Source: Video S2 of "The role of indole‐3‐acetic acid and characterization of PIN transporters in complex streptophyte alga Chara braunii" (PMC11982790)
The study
The authors ask what the auxin indole-3-acetic acid (IAA) does in the multicellular green alga Chara braunii, looking at thallus regeneration, PIN auxin-carrier homologs, protein phosphorylation and cytoplasmic streaming.

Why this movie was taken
It is one of five streaming movies, each with a different treatment (DMSO solvent control, 0.1 or 1 µM IAA, 0.1 or 1 µM benzoic acid as an aromatic-acid control). This one is 0.1 µM IAA. The tip of a 3-week-old thallus, carrying a whorl of branchlets, was cut off, rested 15 min in its medium, and placed on a slide in a drop of Chara medium with the treatment. Filming began 1 min after treatment. It is a single transmitted-light colour view of several branchlet internodal cells; no fluorescent marker or stain is described for it, and velocities were tracked manually. No clock or scale bar is visible in the frames supplied; the frame interval and total real duration are not stated.

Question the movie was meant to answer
How does the cytoplasm move inside branchlet internodal cells in 0.1 µM IAA, and at what speed, for comparison with the other treatments?

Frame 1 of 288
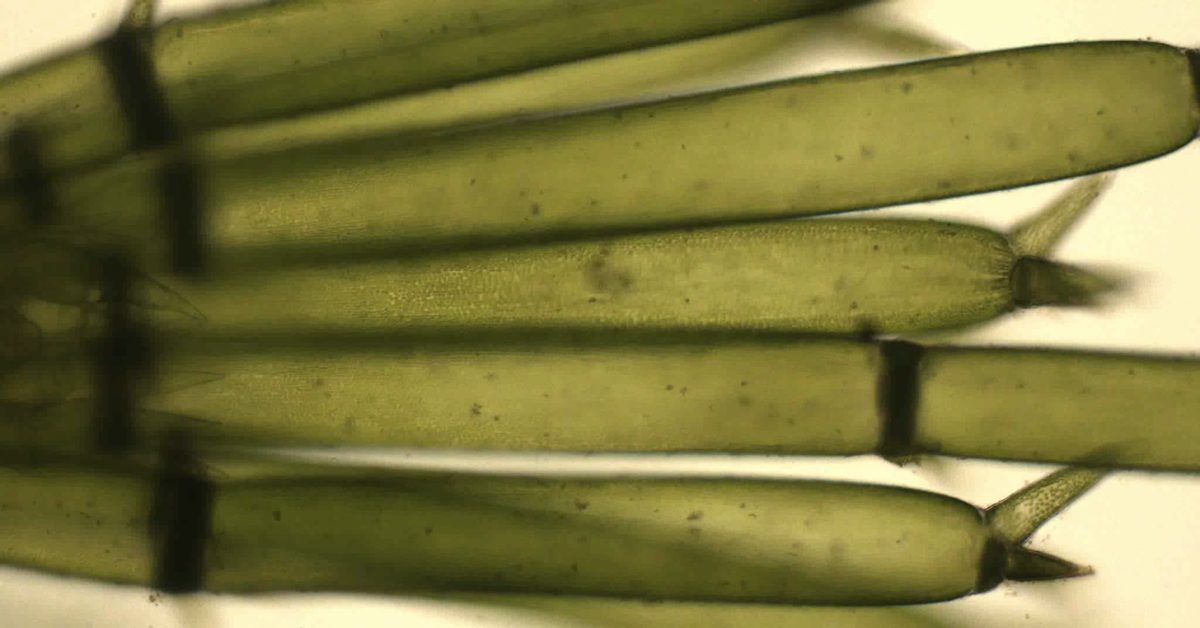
These are branchlets of one *Chara braunii* whorl, radiating from a stem node. Each is a chain of giant internodal cells joined at nodes of small cells, which are dense enough to look almost black here. Two branchlets end in short, pointed cells.

In characean internodes generally, chloroplasts sit anchored in files in the cortical cytoplasm, seen here as fine granular rows along the middle branchlet. Actin bundles lie against their inner face, and myosin XI runs along them, pulling endoplasmic reticulum and dragging the fluid endoplasm with it. The stream goes up one side of the cell and down the other around a large central vacuole, mixing a cell far too long for diffusion alone.

The experiment asks whether 0.1 µM IAA alters this streaming, soon enough that a change would probably mean an effect on myosin, calcium or ion signalling rather than new growth.

The internodes look intact and turgid, with smooth outlines and an even green layer, so excision has not visibly collapsed them. Dark specks and a diffuse body in the middle branchlet may be endoplasmic inclusions or aggregates, but some could be deposits on the wall. Only movement will separate them, and a single frame shows neither streaming nor an IAA effect.

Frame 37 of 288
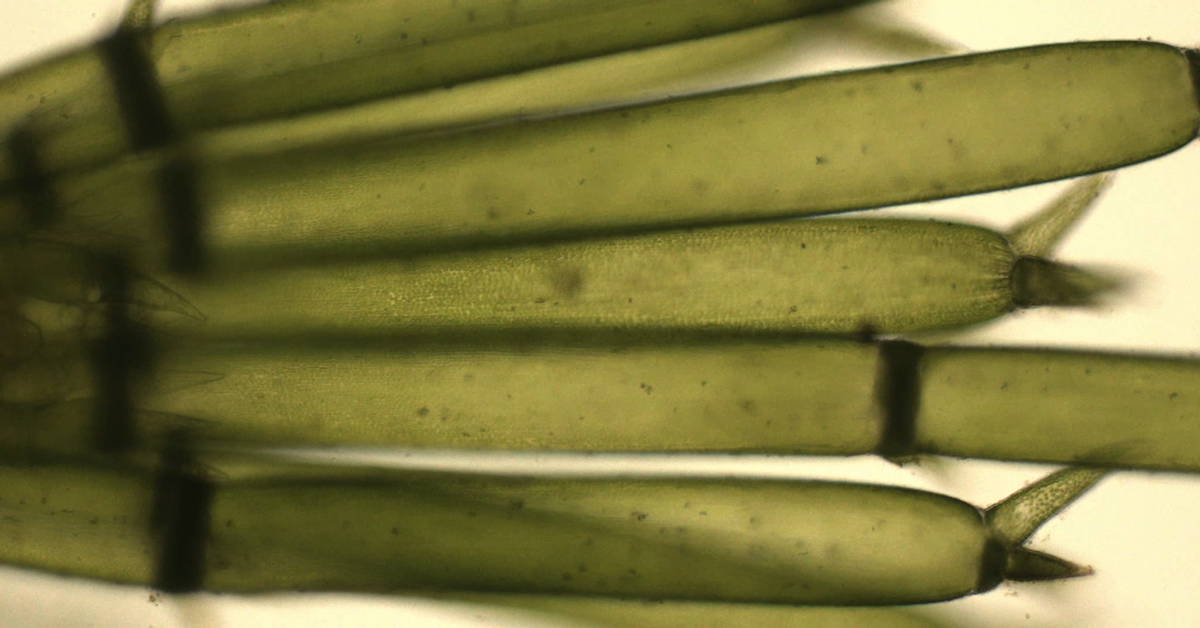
The endoplasm is streaming. In all four large branchlets, specks travel toward the stem node while walls, nodes and chloroplast rows stay put, which identifies the specks as cell contents carried by flow. They advance steadily, without reversals, as expected if many myosins pull along continuous actin bundles.

The second pointed-tip branchlet already shows both limbs of the stream side by side. Specks along one flank move baseward, specks along the other move tipward at least as far, and inclusions between them hardly move. In characean cells generally, a neutral zone parts the two streams (PMC4958633), and this cell appears to be seen across it. The branchlet above the middle one also carries a few marks tipward along one flank. In the middle branchlet I see only baseward flow, so its return limb is probably on the far face.

The middle cell's diffuse body also moves baseward, so it is inside the cell, but it covers only about two-thirds to four-fifths of the distance of nearby specks. It probably protrudes into the vacuole, where sap is only dragged along. Other blurred marks that barely move could lie near zero flow or on the wall. Any IAA effect on speed needs the controls.

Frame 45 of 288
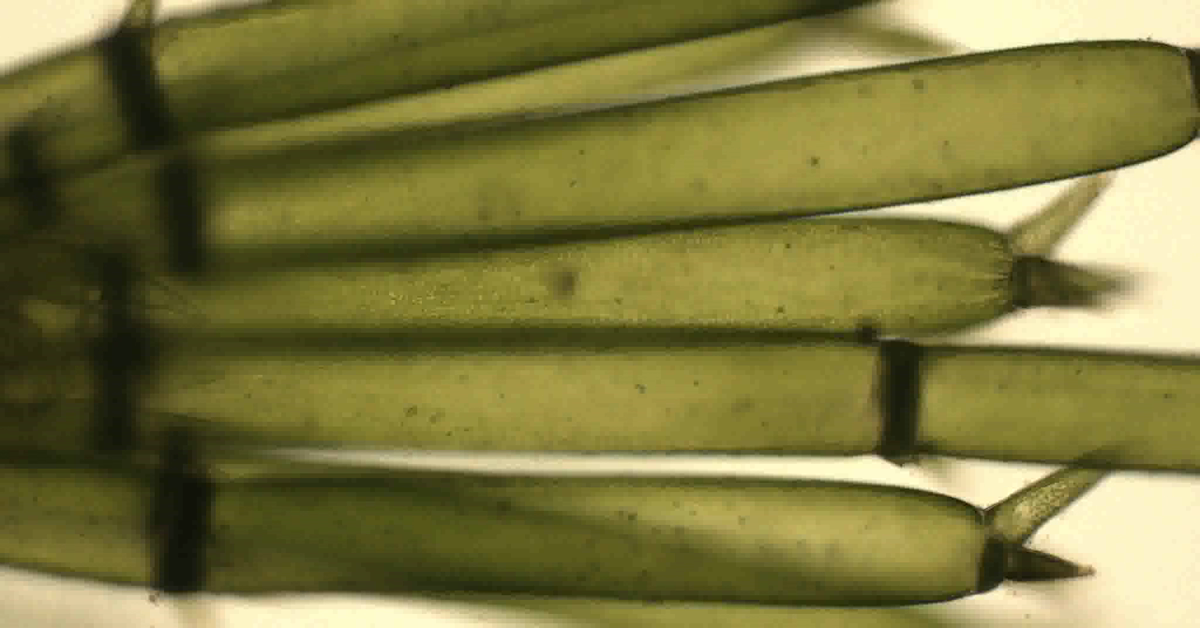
The endoplasm keeps flowing with no visible stall or reversal, and the second pointed-tip branchlet still shows both limbs at once: specks on its two flanks move in opposite directions by about equal steps. The actin cables on the two sides therefore probably carry myosin in opposite senses, as the rotational pattern of characean cells requires. In the branchlet above the pointed-tip middle one, sharp specks creep baseward while a blurred mark nearly stays put and another mark near one flank moves tipward.

Particles within one cell do not move equally. In the middle branchlet, small sharp specks gain on the diffuse body, which still drifts the same way but about half as far. This fits a body dragged partly by vacuolar sap, but being large, or lying near the neutral zone where flow falls to zero, could slow it too. For that reason, speeds compared across treatments should come from similar particles in similar positions.

The chloroplast rows look fainter only because this frame is more coarsely compressed; plastid loss is not indicated. Steady flow suggests the actin–myosin system stays active in 0.1 µM IAA, but not whether IAA changes its speed.

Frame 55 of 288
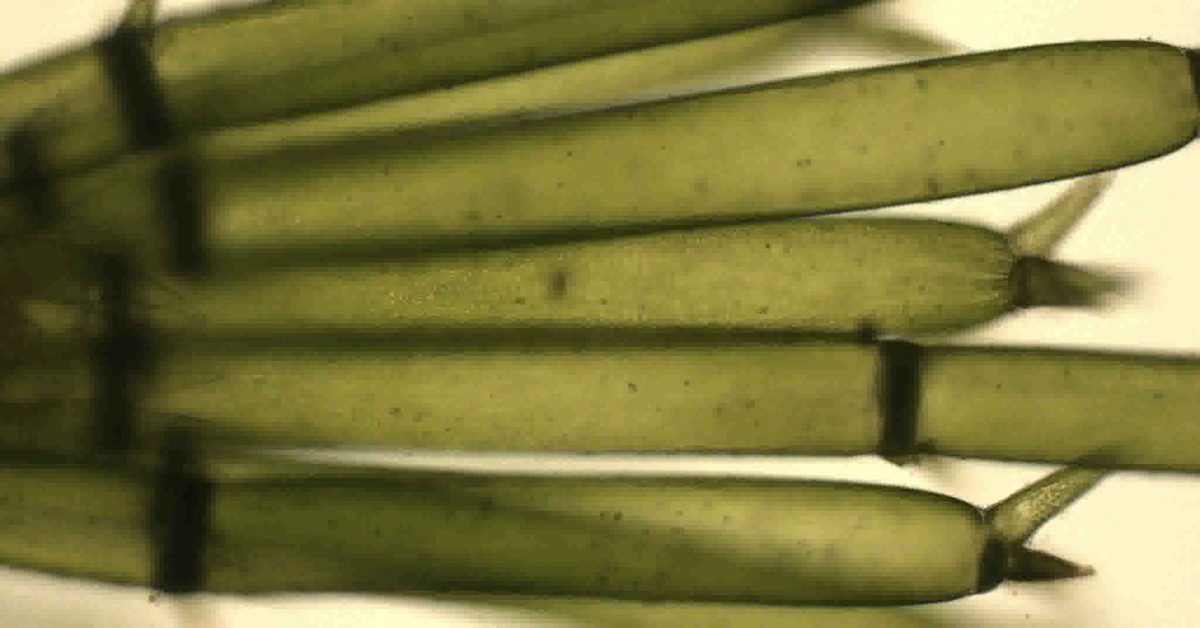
Streaming continues with no stall, reversal or obvious change of pace, so the actin–myosin drive is still holding a steady flow in 0.1 µM IAA. The fastest specks in the branchlets flanking the pointed-tip middle one advance about as far as those in the middle cell, while slower specks in those same flanking cells cover a third to a half of that distance. The main contrast is therefore between positions within a cell, not between cells, and individual tracks are weak evidence for an auxin effect. The middle cell's diffuse body covers only about a third to a half of the distance of nearby small specks.

The diffuse body becomes narrower and more compact. It is probably slowly tumbling, as an object should where fluid speed changes across its width, though drift toward the focal plane could look the same. In the branchlet above, one dark speck opens into a close pair. These are two particles: the faster one came up from the tipward side, drew level with the slower one and is now passing it, so it probably rides in a faster layer.

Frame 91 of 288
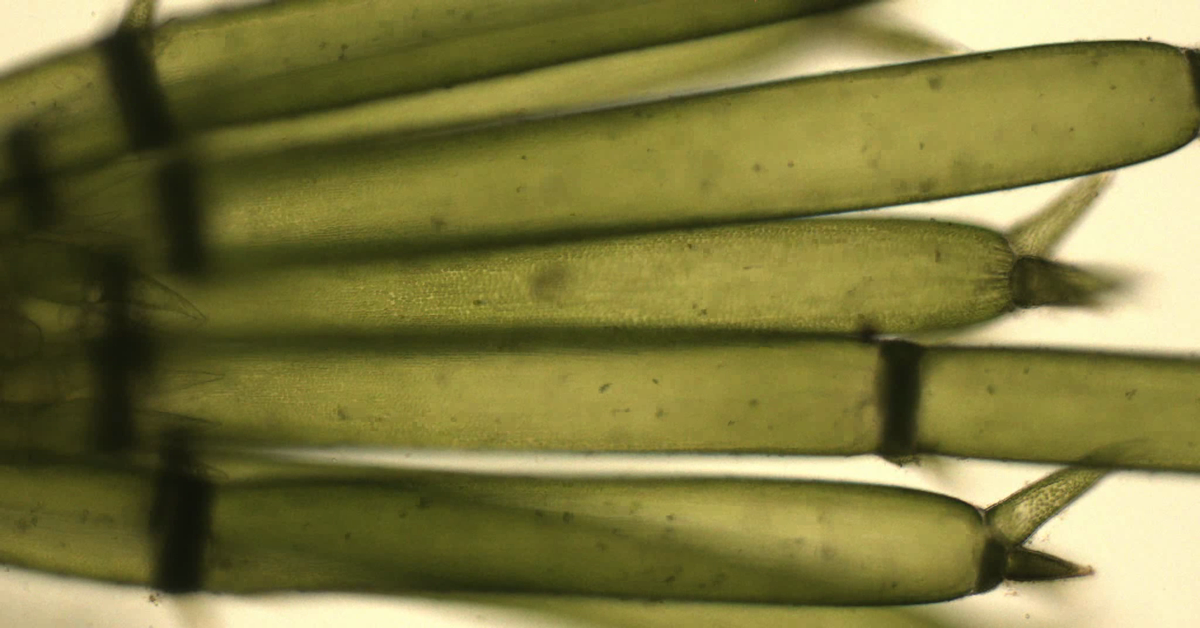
The actin–myosin system still drives a steady flow, and fresh material now reaches the focal face at the tip of the pointed-tip middle cell. A dim patch there sharpens into a ragged dark cluster and starts baseward, as material carried round the cell end from the unseen far face would. It seems to rise into focus, but the turn itself is hidden. The second pointed-tip branchlet continues to carry specks tipward along one flank and baseward along the other.

In the branchlet above the middle one, the close pair pulls apart as its leading member travels more than twice as far as the other, which fits different depths or lanes of flow. A blurred mark beside them barely moves, and if anything edges tipward, so it may be an inclusion near zero flow and not a wall deposit.

In the middle cell, small specks near the two sides cover unequal distances, while the diffuse body makes only about a quarter of their progress. It also blurs and broadens while nearby specks stay sharp, so it has probably shifted in depth, perhaps further into slow vacuolar sap. Any comparison with controls should therefore use the fastest endoplasmic particles.

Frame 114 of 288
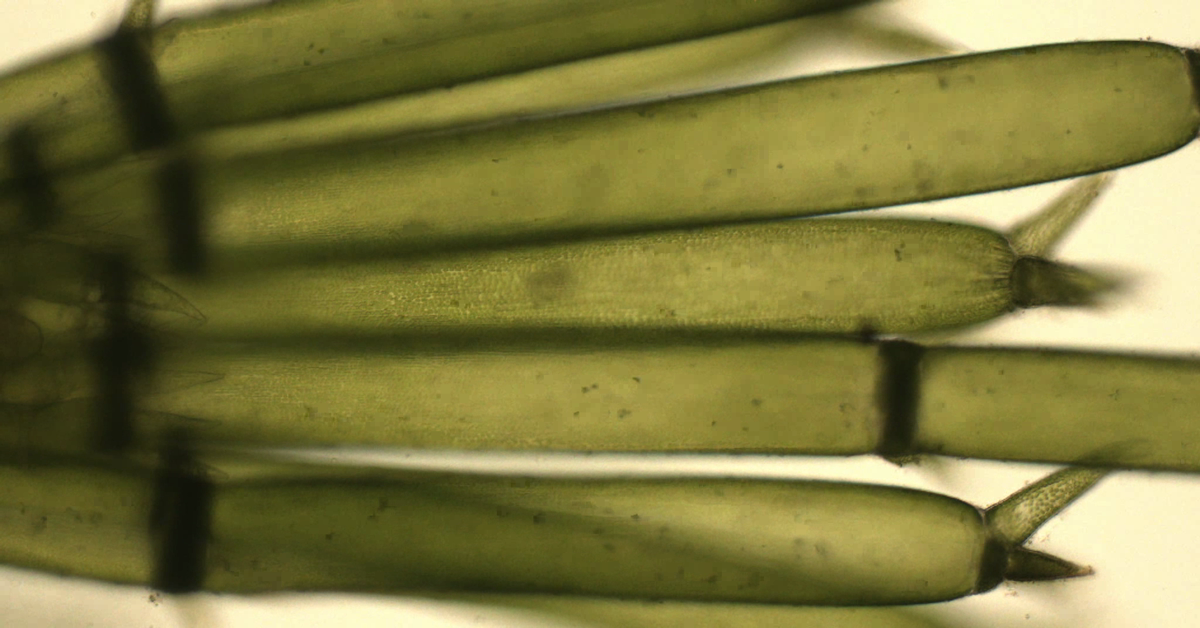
The actin–myosin system keeps delivering endoplasm baseward. In the middle cell, the ragged cluster that appeared at the tip keeps travelling toward the stem node in steady small steps and is now in sharp focus. In the second pointed-tip branchlet the opposite limb is equally active: specks on one flank run tipward about as far as those on the other run baseward, and one of the tipward specks is nearing the cell end. Specks on one flank of the branchlet above the middle one run tipward too.

In that branchlet, the separating pair keeps spreading: the leading particle again goes more than twice as far as its follower, and neither surges nor stalls. So long-lasting a difference points to separate flow positions, such as one particle lying nearer the neutral zone or brushing the cortical gel. The slower particle is the sharper one, so sharp focus alone does not mark the fastest endoplasm.

The middle cell's diffuse body scarcely moves while specks pass, as expected where flow is nearly zero. Streaming remains steady in 0.1 µM IAA.

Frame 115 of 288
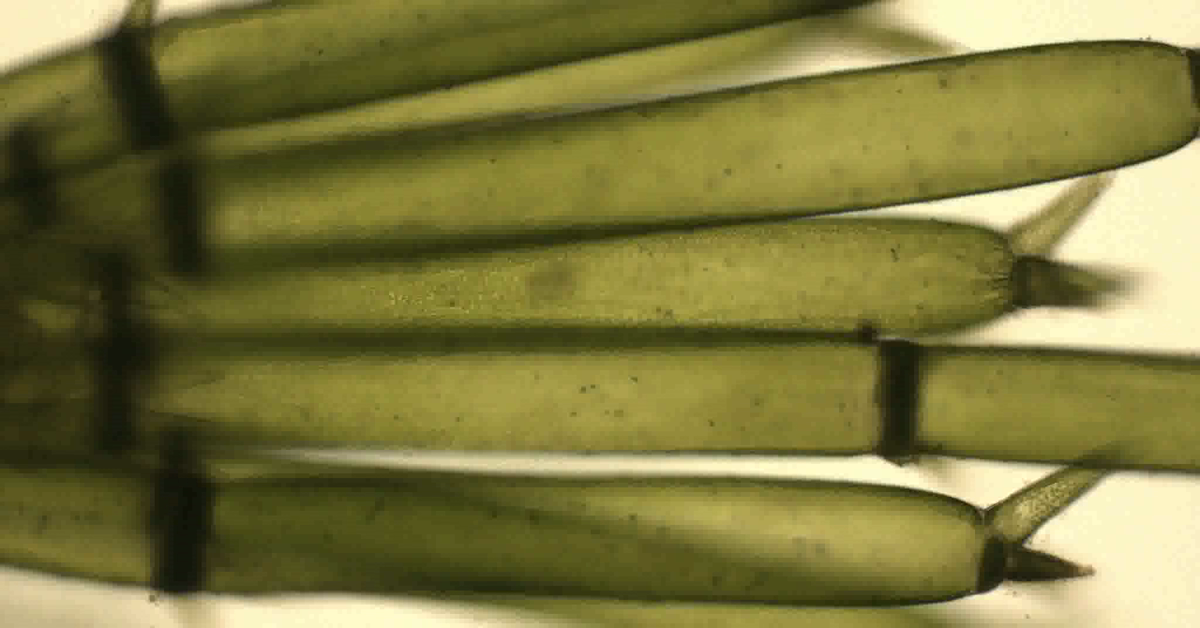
The endoplasm advances only slightly in this single frame step, with no visible stall or reversal. In the pointed-tip middle cell, the ragged cluster near the tip and a speck group near the opposite side move baseward by similar amounts, while the nodes and the diffuse body show no clear displacement. The sharp specks nearest to it in the two flanking branchlets seem to cover less ground, but other specks in those cells have been travelling as fast as the cluster. The lag therefore probably reflects where each particle lies, nearer to or farther from the zero-flow zone, and not weaker myosin activity in those cells.

The chloroplast rows again lose their grain because this frame is more coarsely compressed, so the cortex itself gives no sign of change. Over so short a step the particle shifts are close to measurement error; they support continued streaming in 0.1 µM IAA but not a change in speed.

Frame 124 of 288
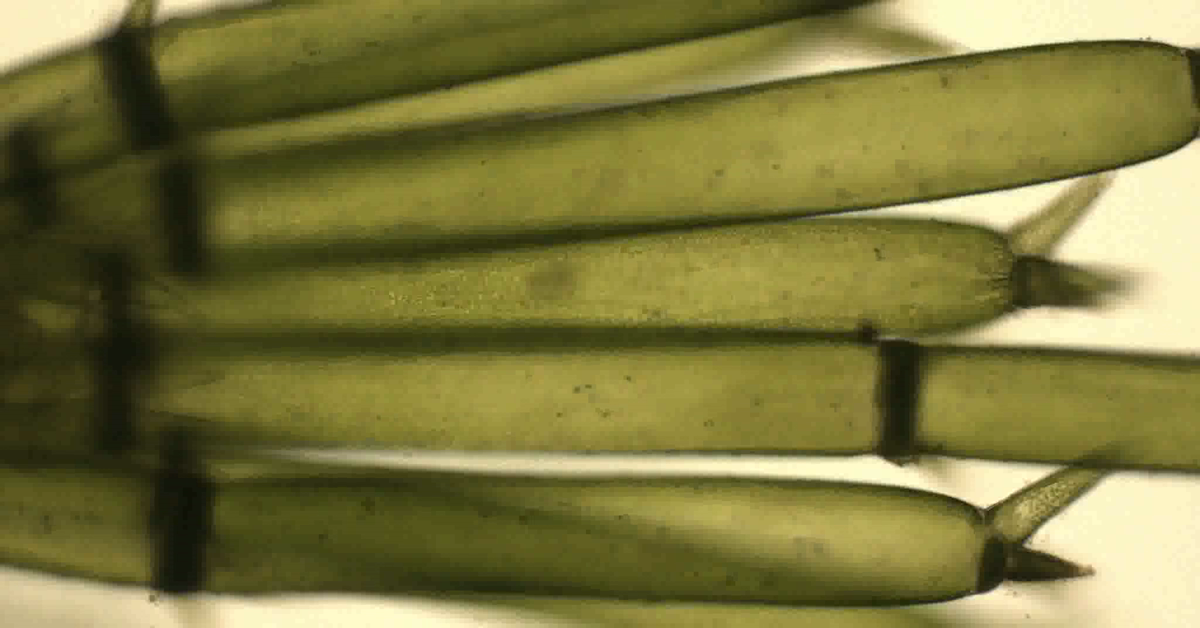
The actin–myosin system keeps pushing endoplasm along at a steady rate, with no stall, surge or reversal. In the pointed-tip middle cell, the ragged cluster moves baseward in small successive steps while its outline changes, so it is probably tumbling or loosely packed. In the branchlet above, the fastest specks travel about as far as the cluster, whereas the slow member of the separated pair covers less than a third of that. The spread lies within cells, which points to flow position and not to differently powered cells.

The branchlet below shows the same thing across its width. Specks on one side of a loose group travel about twice as far as those on the other side, so the group is shearing out of shape. The slower ones probably lie nearer the neutral zone or at a depth where flow is slower.

In the second pointed-tip branchlet, tipward and baseward specks still move by similar amounts on opposite flanks. The middle cell's diffuse body stays essentially in place, outside the fast stream. Streaming persists in 0.1 µM IAA without a visible change in pace.

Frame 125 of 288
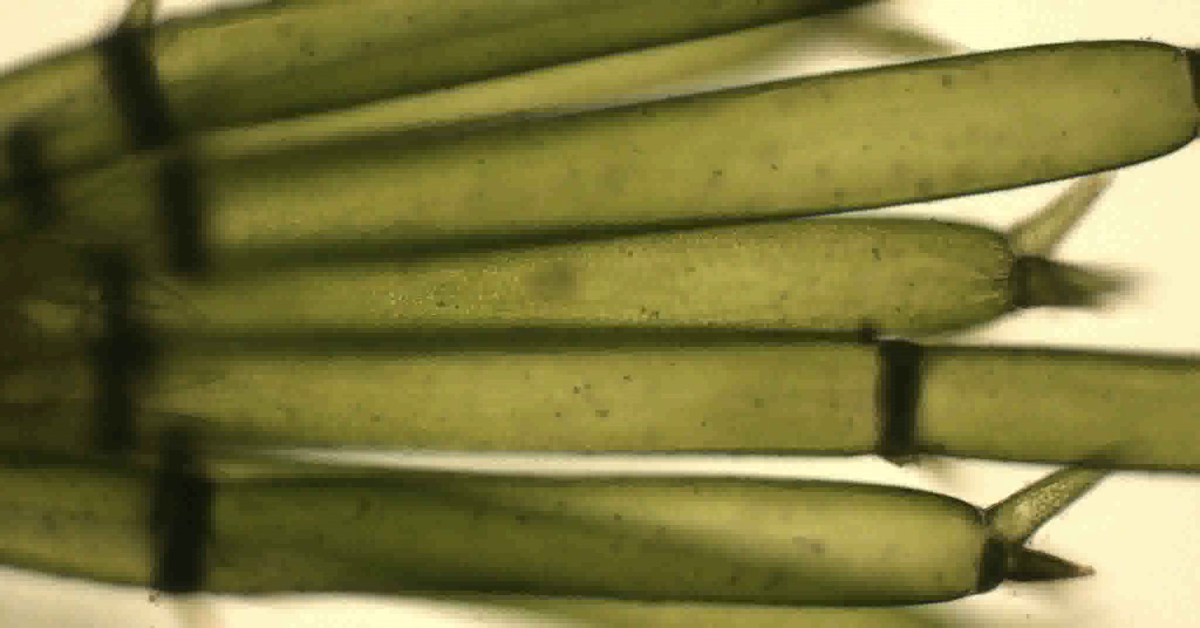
The actin–myosin system keeps carrying endoplasm along its rotational path. Over one frame the movement is tiny, and nothing stalls, surges or reverses. In the pointed-tip middle cell, the ragged cluster and a speck group near the opposite side seem to take the largest steps, while a speck nearer the midline advances less, so position within a cell matters. That speck probably sits in slower fluid, as it would if it lay deeper toward the vacuole.

The cluster now looks like two small clumps, which fits a loose aggregate, but compression changes between these frames, so I would not call it a split. In the branchlet below, most of the speck group barely shifts, too little to separate slow flow from measurement error. The diffuse body stays put. This step confirms continued streaming in 0.1 µM IAA, not a change in speed.

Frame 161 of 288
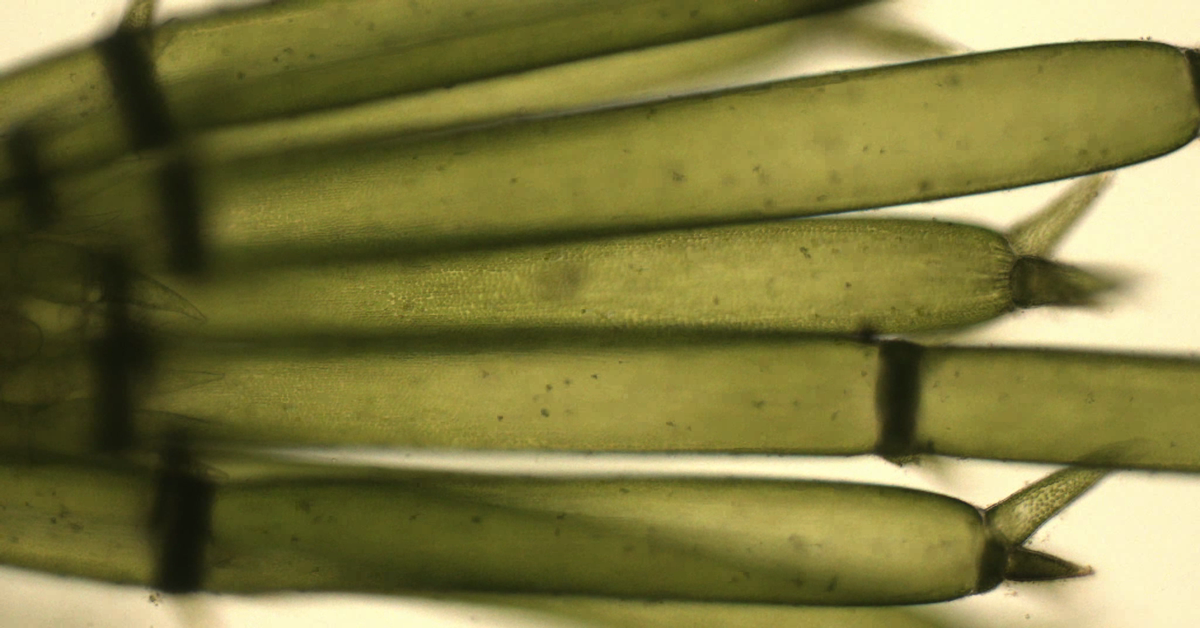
The stream now shows how it closes its loop. In the second pointed-tip branchlet, a speck that had been running tipward along one flank reaches the cell end, swings across the midline beside the end node and arrives near the opposite flank. Actin cables must therefore lead the endoplasm round the cell end, making one continuous circuit of the two opposing limbs.

In the pointed-tip middle cell, the ragged cluster takes nearly equal steps baseward without a pause, and the fastest specks in the branchlet above travel just as far. A slow speck there goes less than half as far as the one ahead of it, so unequal flow persists within a cell. In the branchlet below, the speck group keeps deforming, as specks on one side overtake those on the other; that is what fluid shear across the stream should do.

The middle cell's diffuse body now creeps tipward by roughly an eighth of the cluster's distance. It has probably passed the level of zero flow and begun to feel the return stream. The anchored chloroplast rows stay in place. Streaming shows no clear change of pace in 0.1 µM IAA.

